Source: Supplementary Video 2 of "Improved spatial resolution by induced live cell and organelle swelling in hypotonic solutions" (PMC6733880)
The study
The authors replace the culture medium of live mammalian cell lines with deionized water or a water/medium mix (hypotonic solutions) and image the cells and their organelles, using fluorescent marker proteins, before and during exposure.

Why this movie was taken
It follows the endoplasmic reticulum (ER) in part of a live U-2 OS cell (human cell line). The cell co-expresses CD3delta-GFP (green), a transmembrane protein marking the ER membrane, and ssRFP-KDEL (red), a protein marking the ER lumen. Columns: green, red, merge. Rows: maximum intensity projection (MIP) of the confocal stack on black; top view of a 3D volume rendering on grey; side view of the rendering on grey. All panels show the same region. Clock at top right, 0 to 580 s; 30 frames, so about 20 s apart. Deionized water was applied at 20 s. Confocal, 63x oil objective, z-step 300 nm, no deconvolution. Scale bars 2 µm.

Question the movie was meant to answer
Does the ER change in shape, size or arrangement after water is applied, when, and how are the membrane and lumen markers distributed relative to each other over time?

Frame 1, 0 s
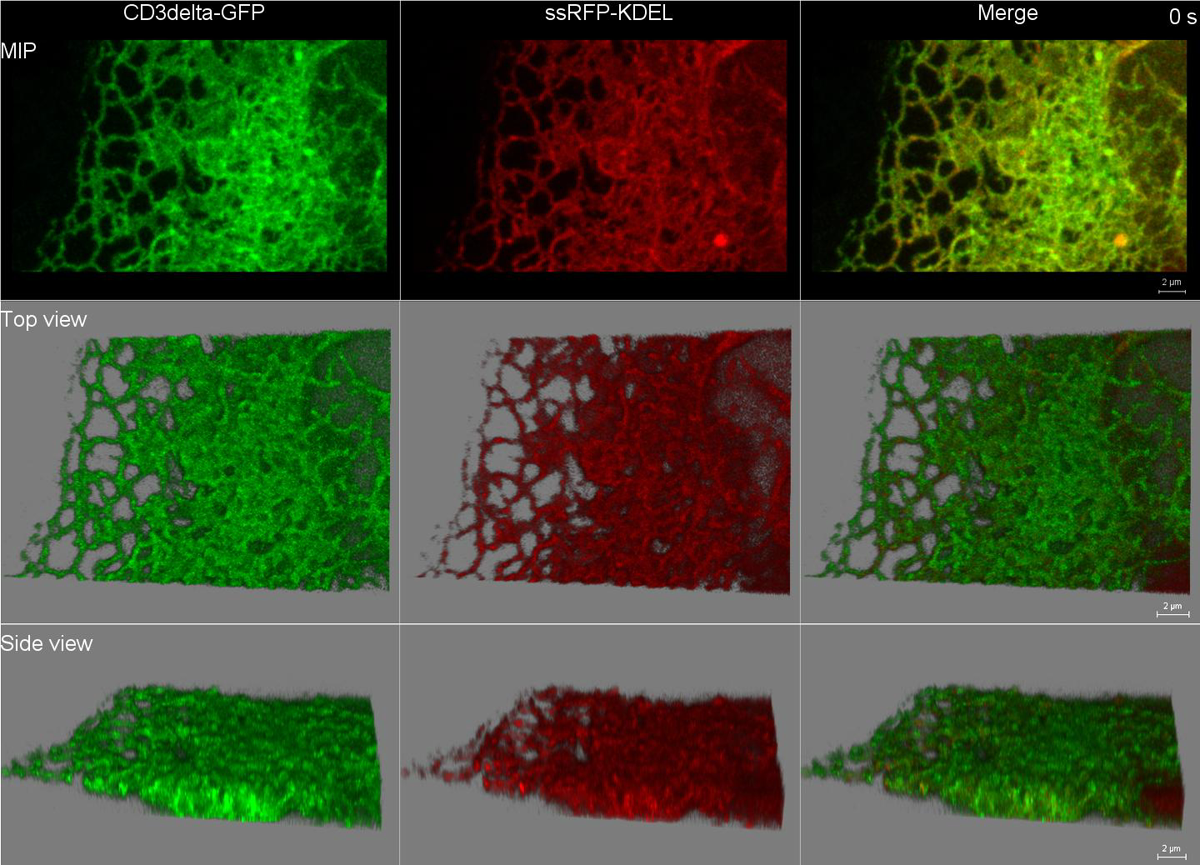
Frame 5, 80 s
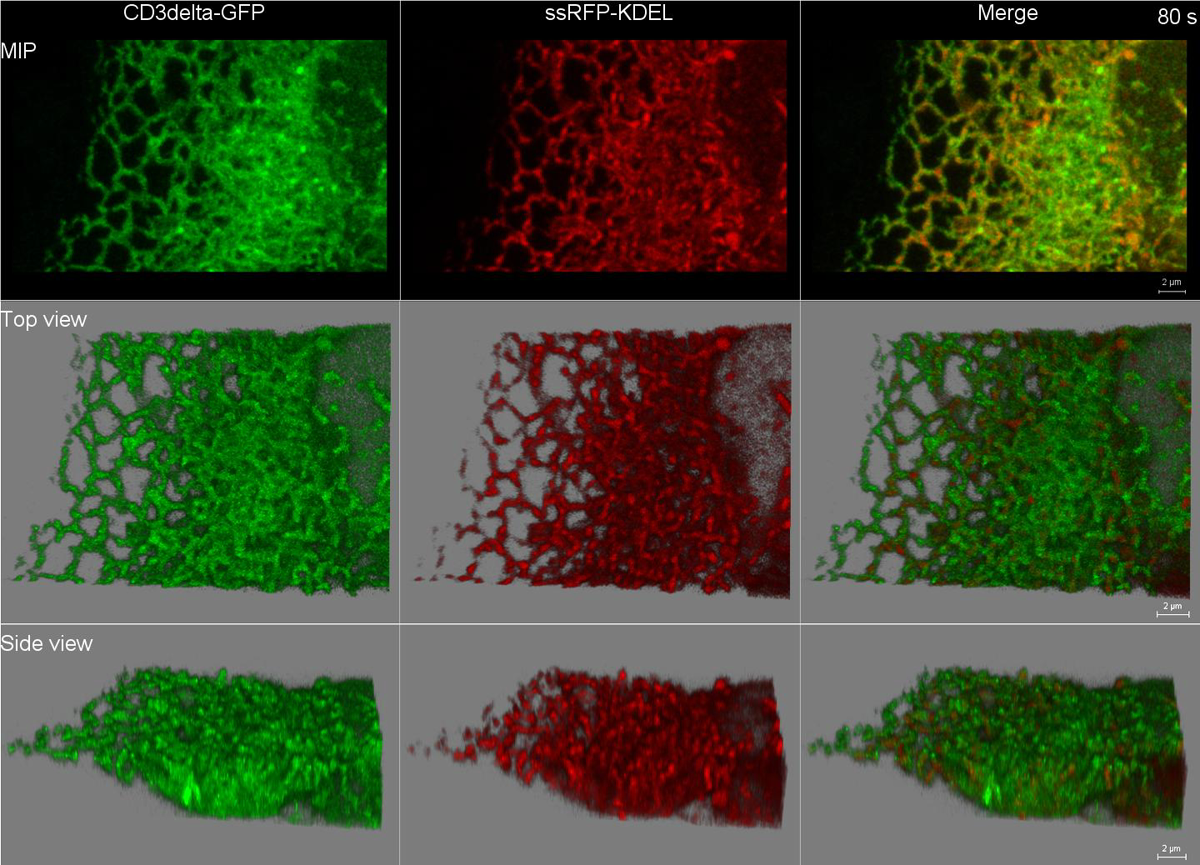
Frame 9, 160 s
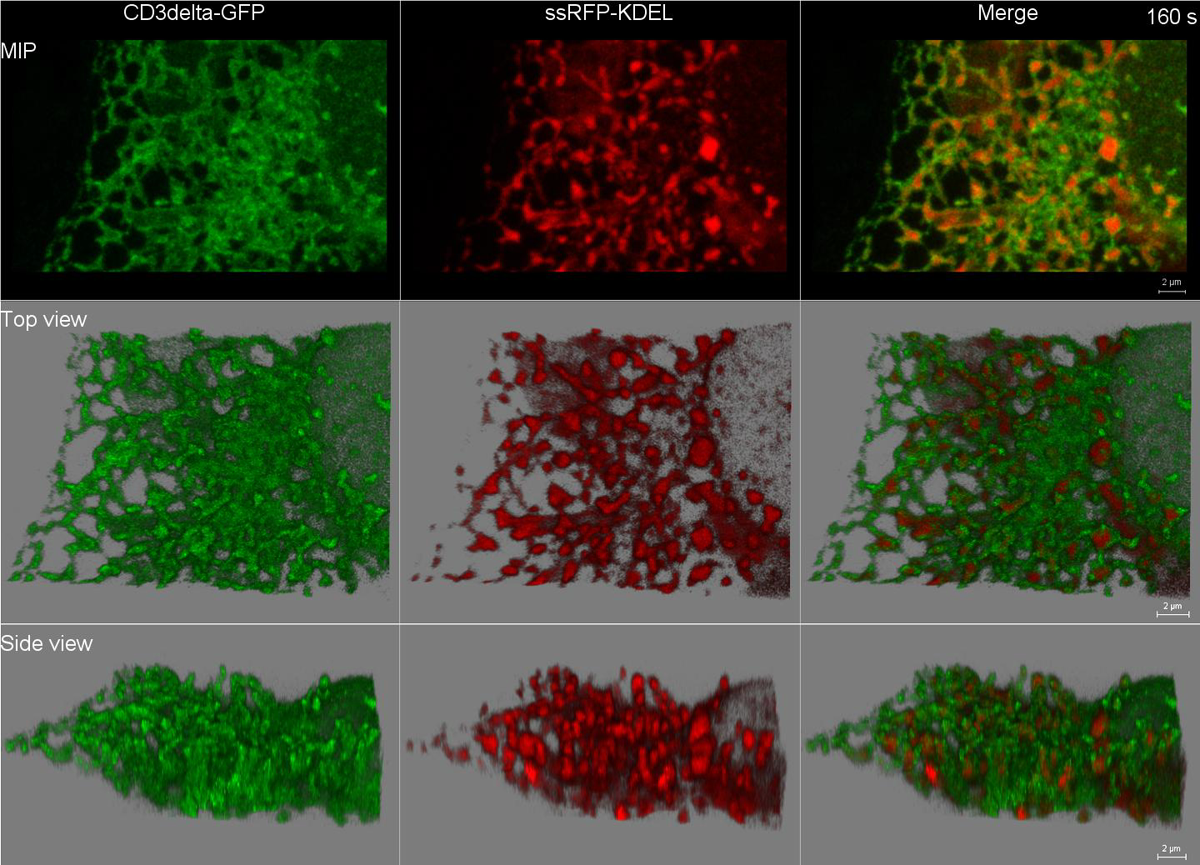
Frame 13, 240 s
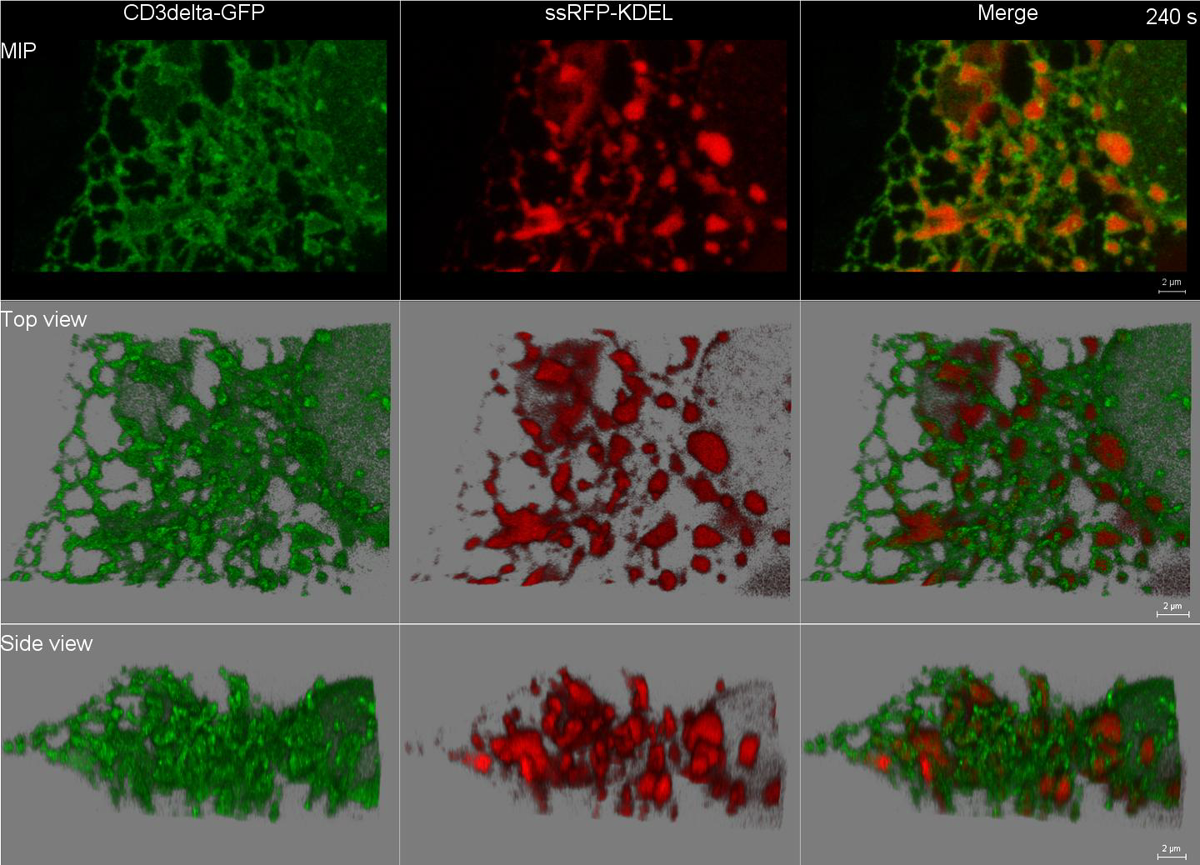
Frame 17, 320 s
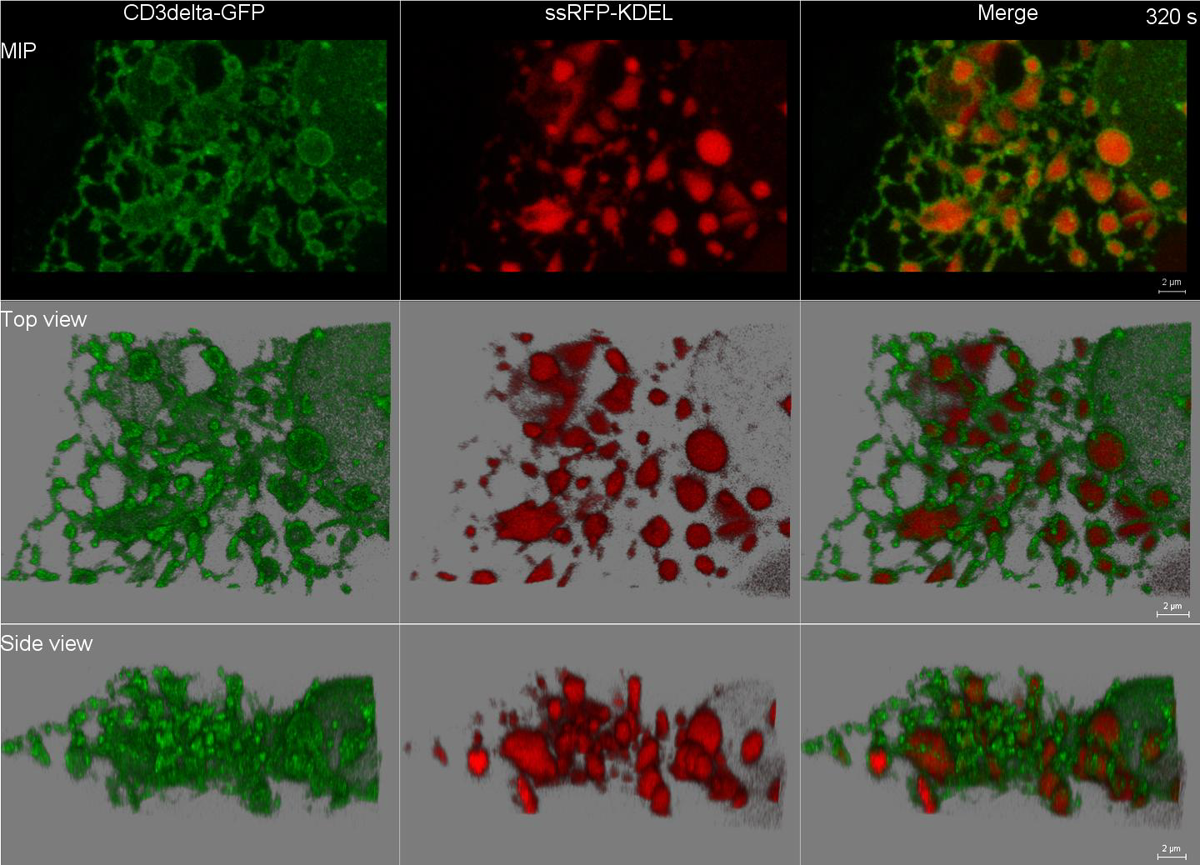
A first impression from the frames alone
The biggest lumen compartment seems to start as a flat, diffuse sheet-like band rather than from beads along tubules. Seen: from about 60-80 s a faint, elongated band carrying both markers, broader and smoother than the tubules around it, lies where the largest compartment later forms. It stays diffuse to about 140 s, turns strongly KDEL-rich at 160-180 s, then becomes the branched body and later the teardrop. The notes describe only KDEL pieces gathering. Inference: sheets or dense tubule matrices have large low-curvature faces, so they could inflate and take up lumen before narrow tubules do. The fate of each ER region may then depend on its shape before water, with the largest swellings nucleating at sheets. Alternatively, the band is several unresolved tubules overlapping in projection.

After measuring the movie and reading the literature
Largest swollen ER body fills a smooth patch
In one water-treated cell, the biggest swollen piece of the endoplasmic reticulum formed where a smooth patch filled with luminal protein, but tubule beads and two other large bodies filled earlier, so flat regions do not swell first and a preference for them remains unproven.

What cannot be tested comes first: the movie offers projections and renderings, so no slice shows whether the band was one flat cisterna. The claim that sheets fill before tubules could be tested, and came out against.

The observation holds for one body in one cell. A smooth band in both channels occupies the site of the lobed body that is largest by projected area from 160 to 420 s. Early on its texture is ordinary: at 60-120 s, 22-33% of matched boxes are smoother in green. By 140 s only 5% are. Then red/green rises from 1.23 to 2.30 in 40 s while green per pixel holds. I infer a flat compartment that thickened as luminal protein gathered. Filling is seen first at the left end, beside a bright junction; inflow from there is not tested. The patch was not lumen-poor beforehand, and its site was mostly a hole at 80-100 s, so it spread or moved there after water.

Order contradicts the proposed mechanism. Peripheral tubules start beading within 20-40 s. At 80 s, 7 of 17 peripheral peaks are already KDEL-enriched, up to 2.03, against 1.28 in the band. Among the ten largest bodies, the earliest to stay above a ratio of 1.5 are numbers 2 and 7, away from patches, at 120 s; the band's body follows at 160 s and two upper-patch bodies at 180 s.

Size is less clear. Three of the five largest bodies lie on one of three hand-drawn patches covering 14% of the ER area (p 0.021), but 3 of 10 (p 0.15) and 3 of 20 (p 0.54) do not exceed chance convincingly. Bodies on patches are larger, 477 against 185 px, with only four on patches (p 0.028). The patches were drawn after filling began, so this is a lead, not a result. The upper patch partly filled, and the lower-right one lost signal.

In COS-7 cells, 0 of 2 pre-water sheets became giant bodies: they opened into network within about 1 min. A third, dim patch kept its median (14-20) to 3.5 min, with a bright body near its edge. This is another cell line at 30 s steps, a weak test.

The source figures show before and after states without tracing origins. The nearest paper opened, PMC11069511, already reports that favouring sheets or reducing tubules enlarges hypotonic ER vesicles. What is left as new is one traced body, and a bead-contact idea seen in 1 patch of 3.

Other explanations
1. Overlapping tubules or a tubular matrix. FOR: ordinary early texture; parallel red rails at frames 7-9; confocal sheets can be tubule clusters. AGAINST: GFP evenness over the patch from frame 8. Probability 0.3.
2. Only bead gathering at that place. FOR: bodies 2 and 7 fill from beads at frame 7; a bright junction touches the site. AGAINST: the fill takes the patch outline. Probability 0.1 alone; may contribute.
3. A sheet spreading or moving in from another plane after water. FOR: hole then patch at this site and in the upper region. Compatible with the main reading, but removes evidence for a pre-water shape at this spot. Not separable without z-slices.
4. Drift, display or bleaching: rejected.

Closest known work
PMC11069511 (opened by passages), nearest: hypotonic Cos7 cells form giant ER vesicles; CLIMP-63 overexpression, which favours sheets, or nocodazole, which reduces tubules, makes them larger. Same: sheet/tubule balance affects vesicle size; this largely performs the proposed perturbation for size. Differs: comparison across treatments; no tracing of one body to one patch in the passages read. Left as new: a single traced body.
PMC6314542 (opened by passages): apparent confocal sheets may be tubule clusters or have nanoholes; no swelling.
PMC6733880: source, same movie, origin not discussed.
King et al. 2020, cited in PMC11069511, was searched for and not found; not read.

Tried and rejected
- Sheets first: against. Red variation on the peripheral network rises 0.23 to 0.57 between 20 and 100 s, GFP 0.21-0.25. Peripheral peaks with ratio above 1.2: 1 of 23 at frame 2, 7 of 17 at frame 5, when their maximum is 2.03 and the band's 1.28; by frame 9 the band matches (2.37 against 2.26).
- All large bodies from patches: against; 7 of the 10 largest at frame 14 lie off the patches. Tracing in the dense zone before frame 6 is unreliable.
- My earlier claim that two other patches simply stay dim: withdrawn. The upper patch's median red rises from 45 to 75 (frames 5-12) and its ratio from 0.87 to 1.53 (frames 5-13); bodies 4 and 5 lie on it, though a dim floor remains. The lower-right patch loses red (92 to about 40-50 by frames 14-16) as green falls faster.
- Automatic smoothness map as sheet detector: fails, dense ER also scores smooth.
- Side view: too crowded to isolate the band before frame 10.
- My earlier 'lumen-poor' label for the patch: withdrawn.

